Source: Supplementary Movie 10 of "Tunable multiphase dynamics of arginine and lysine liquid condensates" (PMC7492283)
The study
The authors mix purified poly-lysine (polyK) or poly-arginine (polyR) with uridine nucleotides or short poly-uridine RNA (pU) to form liquid droplets in a test system without cells. They compare the material properties of the droplets and test what happens when both polymers are present.

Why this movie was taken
It is one of a set in which polyR, 50 residues long, is added to ready-made polyK droplets while the anionic partner is varied (UTP, pU10 or pU50). Here the partner is pU10, an RNA of 10 uridines; the supplement lists it at 1.5 mM. Green is FITC-labelled polyK (about 10% labelled); purple is false colour for Dylight594-labelled polyR (about 1% labelled). pU10 carries no stated label. Single merged panel, spinning disk confocal, about 1 s between frames; the printed clock runs from 0 to 228 s, with 0 s set at the first frame in which polyR signal was detected. Scale bar 20 µm.

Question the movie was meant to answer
After polyR is added, how do the two labelled polymers distribute inside and outside the droplets over time, and does droplet appearance change?

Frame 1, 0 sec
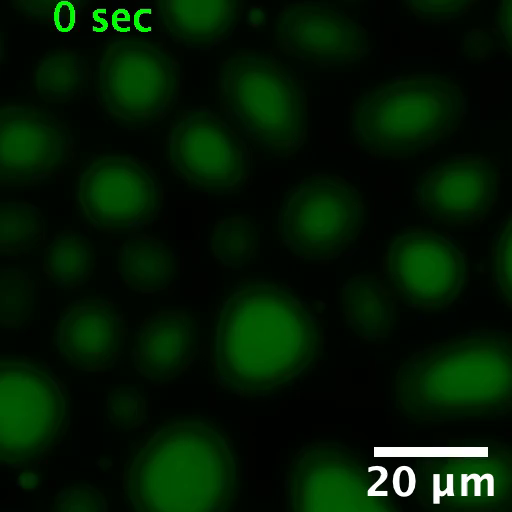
Each droplet here is a complex coacervate: polyK, a chain of positively charged lysines, and pU10, a short RNA with a phosphate backbone, bind through many weak, reversible charge contacts and condense together into a dense liquid, leaving a dilute solution around it. No cell or enzyme takes part, so composition depends on which contacts are favoured and how fast the chains exchange. The experiment adds a competitor. PolyR is also cationic, but arginine's guanidinium group spreads its charge and can hydrogen-bond and stack on uracil, and in other work it generally binds RNA more tightly than lysine does. PolyR could therefore share the droplets, form its own phase within them, or displace polyK from the limited pool of pU10.

At this moment the condensates are essentially polyK/pU10. FITC-polyK is strongly concentrated in them and the surrounding solution is almost dark; pU10 is unlabelled, so its presence is inferred. The larger droplets are smooth and evenly filled, with no internal compartments, as expected for one mixed liquid. Many are round, while the oval ones probably wet the glass unevenly or have fused; dim edges and faint droplets largely reflect material outside the focal plane. Although the clock starts at first polyR detection, no polyR is discernible by eye yet.

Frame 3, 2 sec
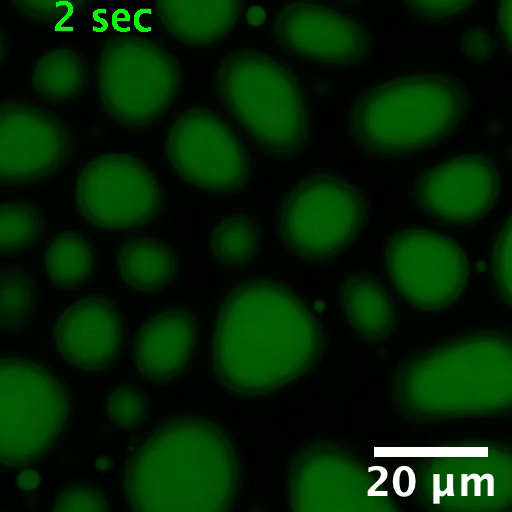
The condensates are still polyK/pU10 liquids with no polyR visible in or around them, so displacement has not visibly begun. FITC-polyK dims in all droplets at once and returns within 2 s, and the droplets now look broader. They have not grown: their positions and spacing hold, no fusion occurs, and such a rapid loss and regain of polyK everywhere is implausible. The focal plane has shifted, probably jolted by the added liquid, and now cuts wider sections.

This sharper section shows polyK at nearly the same level across large droplets, supporting a single well-mixed phase; the small droplets now visible were probably outside the plane before. The smooth oval and rounded-triangular outlines, which a free liquid drop would relax to a circle, fit droplets wetting and partly pinned on the glass. The delay in visible polyR may reflect its travel through the solution and its sparse labelling (about 1%).

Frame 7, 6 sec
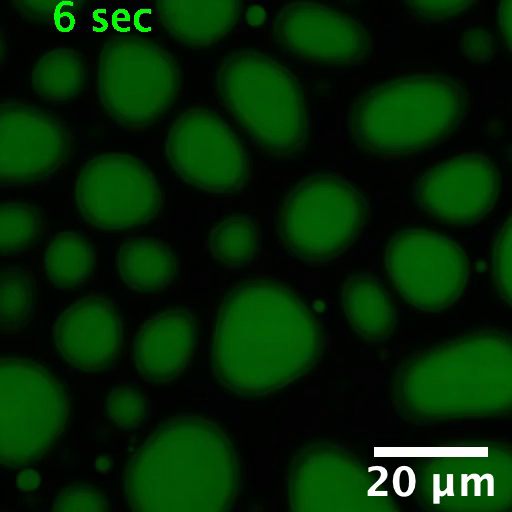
The polyK/pU10 condensates did not visibly change over these four seconds. FITC-polyK stays at the same level and evenly spread inside the large droplets, the surrounding solution stays dark, and no polyR can be made out at droplet edges, inside them or between them. Exchange of polyK for polyR has therefore not reached a detectable extent. Probably too little polyR has arrived here so far, although with only about 1% of it labelled, a small early uptake could go unseen.

The droplets keep their neighbours and do not fuse, and their outlines broaden only marginally and all together, which fits residual focus drift better than growth. The oval and rounded-triangular droplets also hold their shapes, as expected if contact with the glass, rather than surface tension alone, sets their outlines. This steadiness gives a useful baseline: a later loss of polyK or a new internal boundary would stand out against it.

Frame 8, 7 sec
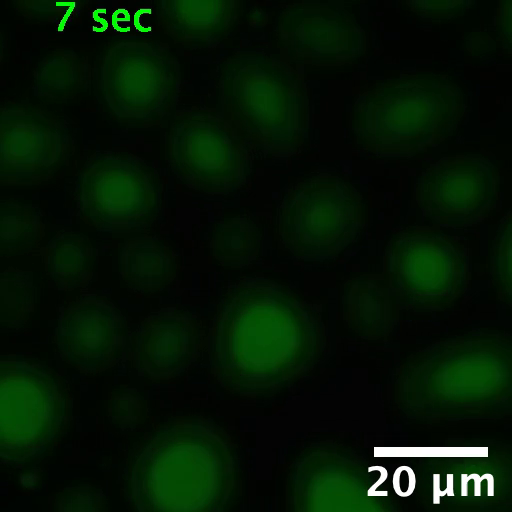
The droplets have probably not lost polyK here; the focal plane has moved again, most likely up toward their tops. FITC-polyK shrinks to a central core within a faint halo that still fills each droplet's former outline. Emptying droplets 10 to 20 µm wide in one second would need polyK to diffuse far faster than is usual in a dense coacervate, and the surrounding solution does not brighten with released polyK. No polyR is discernible either, so nothing here shows displacement.

The new section does reveal shape. Small droplets almost vanish while the largest keep bright cores, as expected if the droplets are domes on the glass and the wider ones stand taller. The rounded-triangular droplet has a nearly circular core, so surface tension probably rounds its free cap while the glass holds its base out of round, supporting the earlier pinning idea.

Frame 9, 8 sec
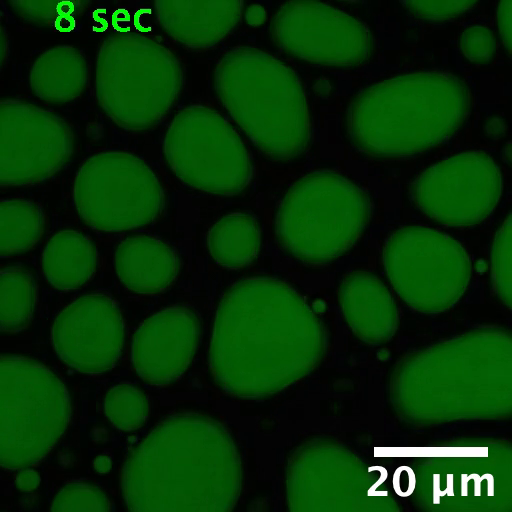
The condensates are still intact polyK/pU10 liquids, and the dimming a second ago was not a loss of polyK. FITC-polyK again fills every droplet evenly out to its edge, in the same places and among the same neighbours. Refilling drops this wide in one second from a nearly polyK-free solution is implausible, so the focal plane has most likely dropped back toward their bases, which confirms the focus reading.

The base section again shows the rounded-triangular and oval outlines where the higher section showed rounder cores, further supporting domes partly pinned on the glass. The small droplets between them reappear too, as expected for shallow drops close to the surface; nothing suggests they have just condensed.

No polyR can be made out in the droplets, at their rims or in solution, and polyK shows no depleted rim or internal boundary. Any exchange at the surfaces therefore remains below what this sparse label reveals.

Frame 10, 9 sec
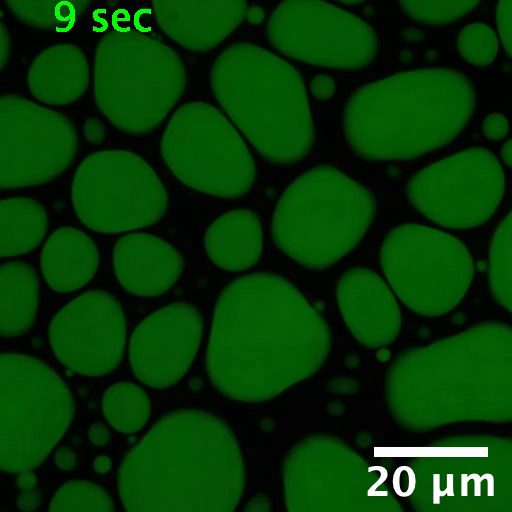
The polyK/pU10 condensates remain single, evenly mixed liquids, and the optical section has probably dropped still closer to the glass. Large droplets broaden together without changing neighbours or fusing, and FITC-polyK stays level inside them. Many small polyK droplets sharpen in the gaps. Several were faint at the same spots a second ago, so shallow drops coming into focus explain them better than fresh condensation, although I cannot exclude that for the faintest. One small droplet beside the rounded-triangular one dims instead, as expected if it sits higher. The 8 s section was therefore not yet at the base, as I had called it.

The footprints are more angular here, and one large droplet has an inward-curving edge. Surface tension would erase such a curve in a free drop, so the contact line is probably pinned to the glass.

PolyR is probably arriving but has not visibly acted. Its signal has risen very slightly and evenly through the solution since 0 s, too faintly to see as structure, and the rise inside the droplets is no larger than outside. PolyK shows no depleted rim, so displacement has still not visibly begun.

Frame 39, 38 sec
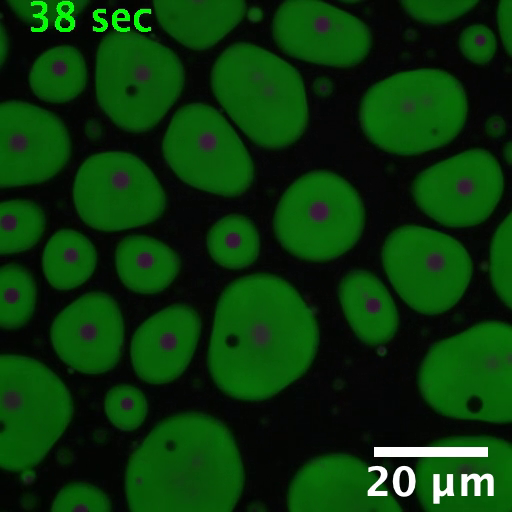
PolyR has entered the condensates and demixed from polyK rather than sharing one liquid. Its signal first rises diffusely through the droplets, then gathers into faint foci: in the tiniest droplets by about 15 s, in small ones by about 20 s, and later in larger ones, where several are still blurred. A compact polyR-rich, polyK-poor core now sits inside most droplets, within a polyK shell. PolyR probably captures pU10 through stronger guanidinium contacts and builds a separate liquid, though pU10 itself is unseen. With UTP, other work also finds arginine-peptide cores nested in poly-lysine shells (PMC12232295).

In elongated droplets the foci line up along the long axis, well away from the edge. Perhaps polyR gathers where the droplet is deepest, but one optical section cannot show its route. In one mid-sized droplet two foci fuse into a single round core by 34 s, so the new phase already behaves as a liquid.

A few large droplets also grow round pockets lacking both labels, probably vacuoles of dilute solution expelled as pU10 is redistributed.

Several outlines shrink and round up. The droplet with the inward-curving edges pulls one end back by about 6 µm and its curves soften, so the contact line was not permanently pinned. Small droplets fade as well, which suggests polyK/pU10 is dissolving as polyR takes pU10.

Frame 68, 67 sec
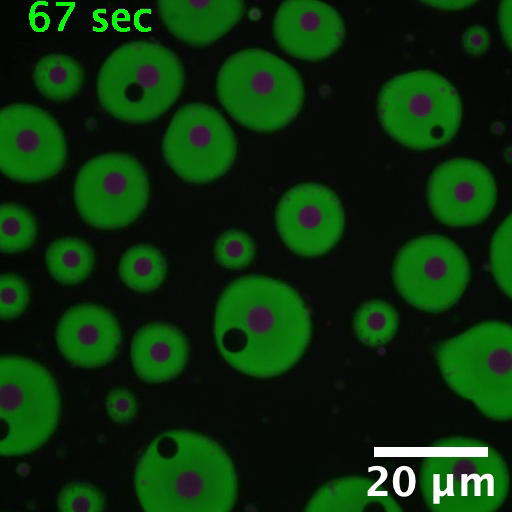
PolyR keeps collecting in the cores while the polyK shells retract around them. Cores in the large droplets sharpen and grow, and more paired cores become one: in the lowest large droplet, two touch, form a dumbbell and round up within about 10 s, as expected of a liquid.

The shells shrink steadily and most become nearly circular; the small oval droplet goes from roughly 10 by 13 µm to 8 µm. PolyK is dissolving, probably because polyR takes its pU10: the FITC-polyK signal of the surrounding solution rises by about 60% over this interval. Release from the glass may also round some droplets. FITC-polyK brightens by nearly a fifth in the remaining shells, so they may be denser, or the dye less quenched. Faint satellite droplets keep polyR signal while losing polyK, which supports displacement over focus drift.

Vacuoles enlarge, and one at a droplet edge opens to the outside by 55 s, leaving a notch, as expected if it held dilute solution. From about 55 to 60 s tiny polyK-poor spots also dot several shell margins. Unlike the vacuoles, several of them carry polyR signal, so new polyR-rich droplets are probably nucleating where incoming polyR first meets polyK/pU10.

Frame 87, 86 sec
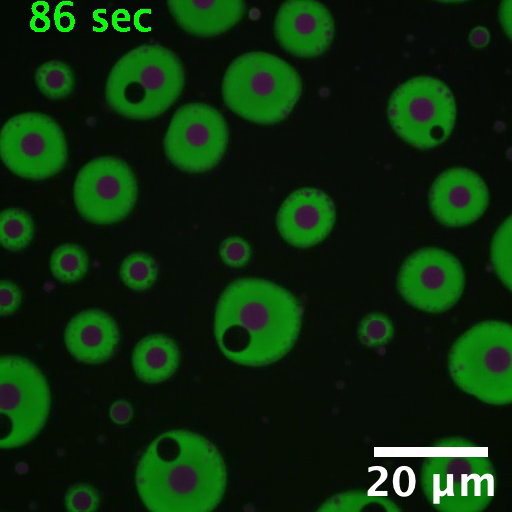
The polyK shells keep dissolving from the outside while the polyR-rich cores persist and enlarge slightly, and the FITC-polyK signal of the solution goes on rising. Most measurable droplets lose about 1.5 to 2 µm of diameter in 19 s whatever their size. Steady erosion at the surface fits this better than purely diffusion-limited dissolution, which would make small droplets recede faster, although changing contact with the glass blurs the comparison. Small droplets therefore run out of polyK first: two now have only a thin polyK rim around a polyR core, a likely preview of the larger ones' fate if polyR keeps taking pU10.

More spots appear along the shell margins, and several clearly carry polyR signal, so polyR-rich liquid keeps nucleating at the edge as well as collecting in the core. The large vacuoles remain label-free and match the surrounding solution, and those touching cores stay distinct.

The pointed droplet holds its tip until about 76 s, then rounds up, suggesting that its pinned contact line let go.

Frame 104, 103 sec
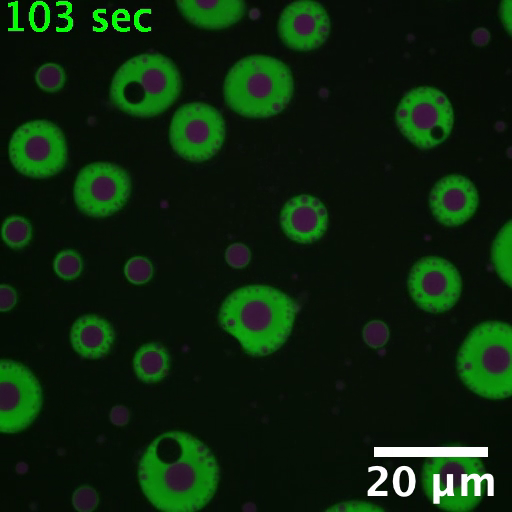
PolyR/pU10 is outlasting polyK/pU10, and the smallest droplets are nearly finished converting. Their polyK shells have thinned to a rim around a polyR-rich core, and in several the rim itself is fading. These cores also grow, some from about 4 to 4.5 µm, so polyR-rich liquid is still accumulating. In some small droplets the marginal polyR spots vanish as the core expands, probably because they fused with it. That a thin polyK layer persists last, all the way around, suggests polyK-rich liquid wets the polyR phase.

Larger shells still lose roughly 1.5 to 2 µm of diameter, supporting surface-limited erosion. Spots along their margins multiply, and some grow to more than 1 µm with clear polyR signal, strengthening the reading of new polyR droplets.

The central droplet's vacuole disappears between 100 and 103 s, leaving a notch: the retreating shell probably thinned until the vacuole opened to solution. The left-edge droplet had lost its vacuole by 92 s.

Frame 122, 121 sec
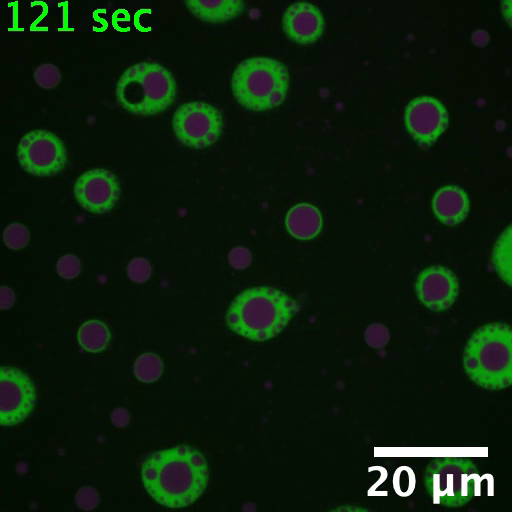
The smallest condensates have finished converting from polyK/pU10 to polyR-rich liquid. Their last FITC-polyK rims fade, leaving round polyR droplets about 3 to 4.5 µm wide that hold their size, so polyR probably retains the pU10 while polyK goes into solution, where its signal is still rising.

Mid-sized droplets now go through the same steps. As the shell thins, marginal polyR droplets disappear and the core expands, most likely because the retreating edge brings them together to fuse. In the small droplet above the central one, the core grows from about 5 to 6 µm, mostly between 109 and 115 s. Its thin polyK rim then persists while the outline nearly stops shrinking, further support for polyK wetting polyR.

Larger shells still lose about 2 µm, and their marginal polyR droplets coarsen. Two more vacuoles disappear, in the lowest droplet by 118 s and the upper-right one by 121 s, each next to a retreating edge, consistent with opening outward. The central droplet draws to a point, suggesting it remains pinned there.

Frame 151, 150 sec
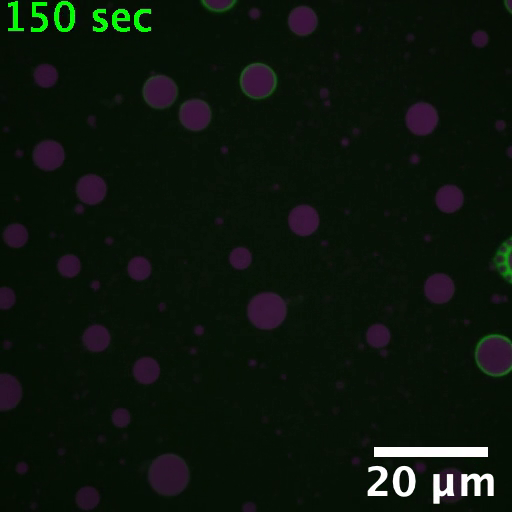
Conversion from polyK/pU10 to polyR-rich liquid now finishes in nearly every droplet. The last polyK shells vanish roughly in size order: small and mid-sized droplets by about 145 s, then the central and lowest ones by 150 s. Only a few large or late droplets keep a rim, and the right-edge one still has a shell packed with round inclusions.

Shells retreat faster than before: the lowest droplet goes from about 11.5 to 9 µm by 136 s. Its marginal polyR droplets disappear as its core expands from about 6 to 7 µm. Near the left edge, a core bulges at 126 s and is round by 131 s, direct support for fusion. The last large vacuole opens outward at about 126 s.

Recently bared polyR droplets then measure slightly narrower, some from about 5.7 to 5.2 µm, while the smallest stay steady. Their polyR signal does not brighten, as it should if the same polyR were packed into less volume, so compaction is not established; loss of the bright polyK rim from the edge, or a change of shape, could account for it.

Released polyK is visible outside. The FITC-polyK signal of the solution, rising throughout the conversion, peaks at about 140 to 150 s at nearly four times its level at 9 s, and levels off as the last shells run out.

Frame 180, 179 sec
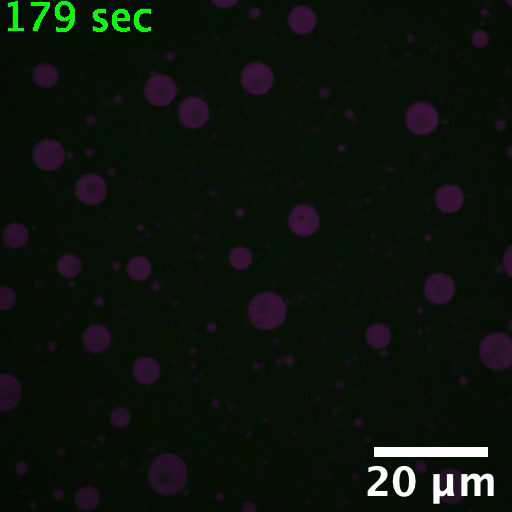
Every condensate in view has now converted to polyR-rich liquid, and the slow phase that follows is internal rearrangement. The right-edge droplet, last to convert, repeats the earlier sequence quickly: its shell still holds round polyR inclusions at 155 s, is a smooth thin rim by 160 s and is gone by 169 s. FITC-polyK is no longer strongly concentrated in or around any droplet, so most polyK has gone into solution, probably while polyR keeps the pU10. The solution's FITC-polyK signal now declines by about a tenth; with few shells left to supply it, spreading of polyK into the bulk or bleaching could explain this.

Droplets that just lost their rims settle a little narrower (the lowest from about 7.2 to 6.8 µm), while those bared earlier barely change. From about 160 to 165 s, dim patches appear inside many mid-sized and large polyR droplets and deepen gradually: by 179 s the centre of several carries about a fifth to a third less polyR signal than the margin, while the smallest stay even. The patches lack FITC-polyK, so they are probably pockets of dilute solution, inside the droplet or against the glass; uneven polyR labelling is also possible. Tiny polyR droplets drift between the large ones.

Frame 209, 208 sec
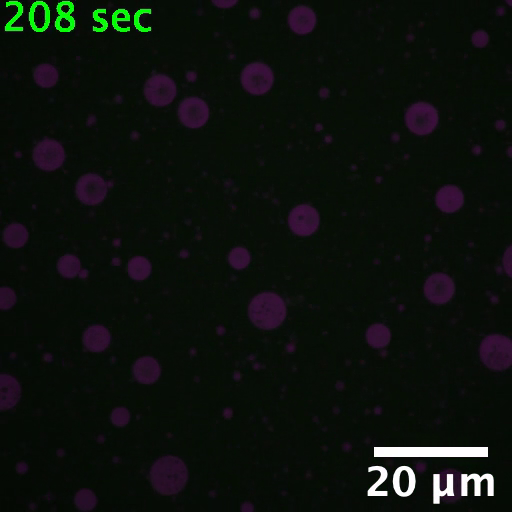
The polyR-rich droplets no longer visibly grow or shrink, but their interiors are still changing. Large droplets keep their places and their widths to within about 0.2 µm, and FITC-polyK does not re-concentrate anywhere, as expected if polyR keeps the pU10. The faint polyK signal in solution goes on falling.

The dim patches take two courses. In many mid-sized droplets they keep deepening, until the centre has about a quarter to nearly half less polyR signal than the margin. In the largest they deepen and then vanish abruptly: in the central droplet at about 184 s, the lowest at about 190 s and the lower-right one by 203 s. Each droplet keeps its position and width and is left with a bright interior and only a few tiny dark spots.

Refilling within a few seconds, after tens of seconds of slow deepening, argues against slow mixing in a viscous interior. It fits better a pocket of dilute solution, perhaps trapped against the glass, that breaks up or is expelled. Polymer motion can still be slow here, since other work finds arginine/RNA droplets less dynamic than lysine/RNA ones (PMC6606616).

Tiny polyR droplets become more numerous and keep changing places between the large, probably glass-held ones. Two now lie against larger droplets, but no fusion is visible.

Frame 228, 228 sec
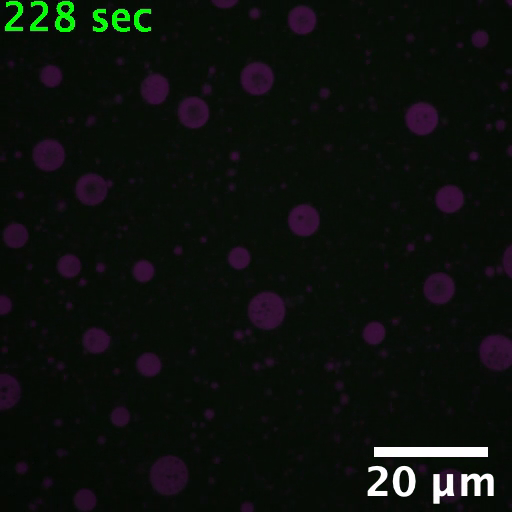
The polyR-rich droplets have finished converting, and some now appear to be coming loose from the glass. At least five mid-sized droplets shift by about 0.8 to 1.1 µm and look narrower (the upper-left one from about 4.3 to 3.9 µm), at different times: one by 211 s, another by 218 s, three more from about 223 s. Droplets that stay put keep their widths, so loss of polyR is a poor explanation. More likely each moving droplet's contact line let go and it rounded up, leaving a smaller cross-section near the glass.

Two droplets lose their dim centres as they move. The upper-right one loses its centre patch within a second, at 213 s, without moving or narrowing, and is left with three small dark spots. Several other stationary droplets keep theirs. Such abrupt refilling again argues against slow relaxation deep inside and fits dilute solution trapped at the glass contact, set free either when the droplet lets go or when the pocket breaks up; a rotating droplet could also carry a patch out of the section.

One tiny droplet drifts away from its larger neighbour; another stays against its neighbour for 20 s without fusing. FITC-polyK does not return to any droplet.

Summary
PolyK and pU10 condense through reversible charge contacts. Added polyR probably wins pU10, because guanidinium groups bind RNA more strongly in other work; pU10 itself is unseen. Until 9 s the droplets stay evenly mixed polyK/pU10 liquids, and their sudden changes are focus shifts. PolyR then enters diffusely and demixes: foci show in the smallest droplets by about 15 to 20 s and cores in most by 38 s, surrounded by a polyK shell; some droplets also form label-free vacuoles. Touching foci fuse from about 34 s, so the new phase is liquid. Shells shrink inward while the polyK signal of the solution rises, new polyR droplets appear along the shell margins from about 55 s, and cores expand, at least partly by fusion. Vacuoles disappear, mostly where the retreating edge reaches them. The smallest droplets lose their polyK rims by 121 s, most others by 150 s, the last by 169 s. PolyR-rich droplets remain, far smaller than their parents: the central one goes from about 21 to 6.7 µm. Dim patches then develop inside many, several of which vanish abruptly, and some droplets shift until 228 s.

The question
The movie answers the distribution question clearly in outline. PolyK starts concentrated throughout the droplets (8 s), becomes a shell around polyR-rich cores (38 to 67 s), thins to a rim and is lost (150 to 169 s). It goes into solution: the FITC-polyK signal outside rises nearly fourfold from 9 s to a peak at 140 to 150 s, then falls by about a quarter by 228 s, through dilution, bleaching or both. PolyR rises faintly in the solution during the first minute and ends concentrated in the droplets and in tiny ones between them. Appearance also changes: one phase becomes two, with transient vacuoles, then one smaller phase.

It answers only partly how much of each polymer lies outside, because display values are uncalibrated and only about 1% of polyR is labelled. Unlabelled pU10 leaves its transfer inferred, and early focus shifts hide small initial changes.

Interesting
First, tiny polyR droplets between the large ones become steadily more numerous, roughly doubling from 150 to 228 s. Some released pU10 may condense afresh with polyR outside, so conversion would not be purely in place. Confidence is moderate, since settling or older droplets could contribute; in the companion movie with 1.5 mM UTP, polyR droplets keep accumulating in view long after polyK has gone. Labelled pU10 and z-stacks would show where the RNA goes.

Second, shells recede at about 0.09 µm of diameter per second between 67 and 103 s with no clear dependence on size, and somewhat faster later. Exchange at the surface, rather than diffusion alone, may set the pace. Confidence is low to moderate, because loss of glass contact also changes width. In the companion movies polyK is gone by about 50 s with UTP but traces remain at 442 s with pU50, so partner length may matter, though droplet sizes and delivery differ. Matched droplets on non-wetting surfaces, with volumes from z-stacks, would test it.

Third, dim patches deepen over tens of seconds in many larger polyR droplets, then in several vanish within a few seconds, at about 184 s in the central one and at 213 s in the upper-right one. This favours dilute solution trapped in or under the droplet over slow relaxation, but the cause is not settled. Volume imaging, a soluble inert dye and photobleaching recovery could separate these.

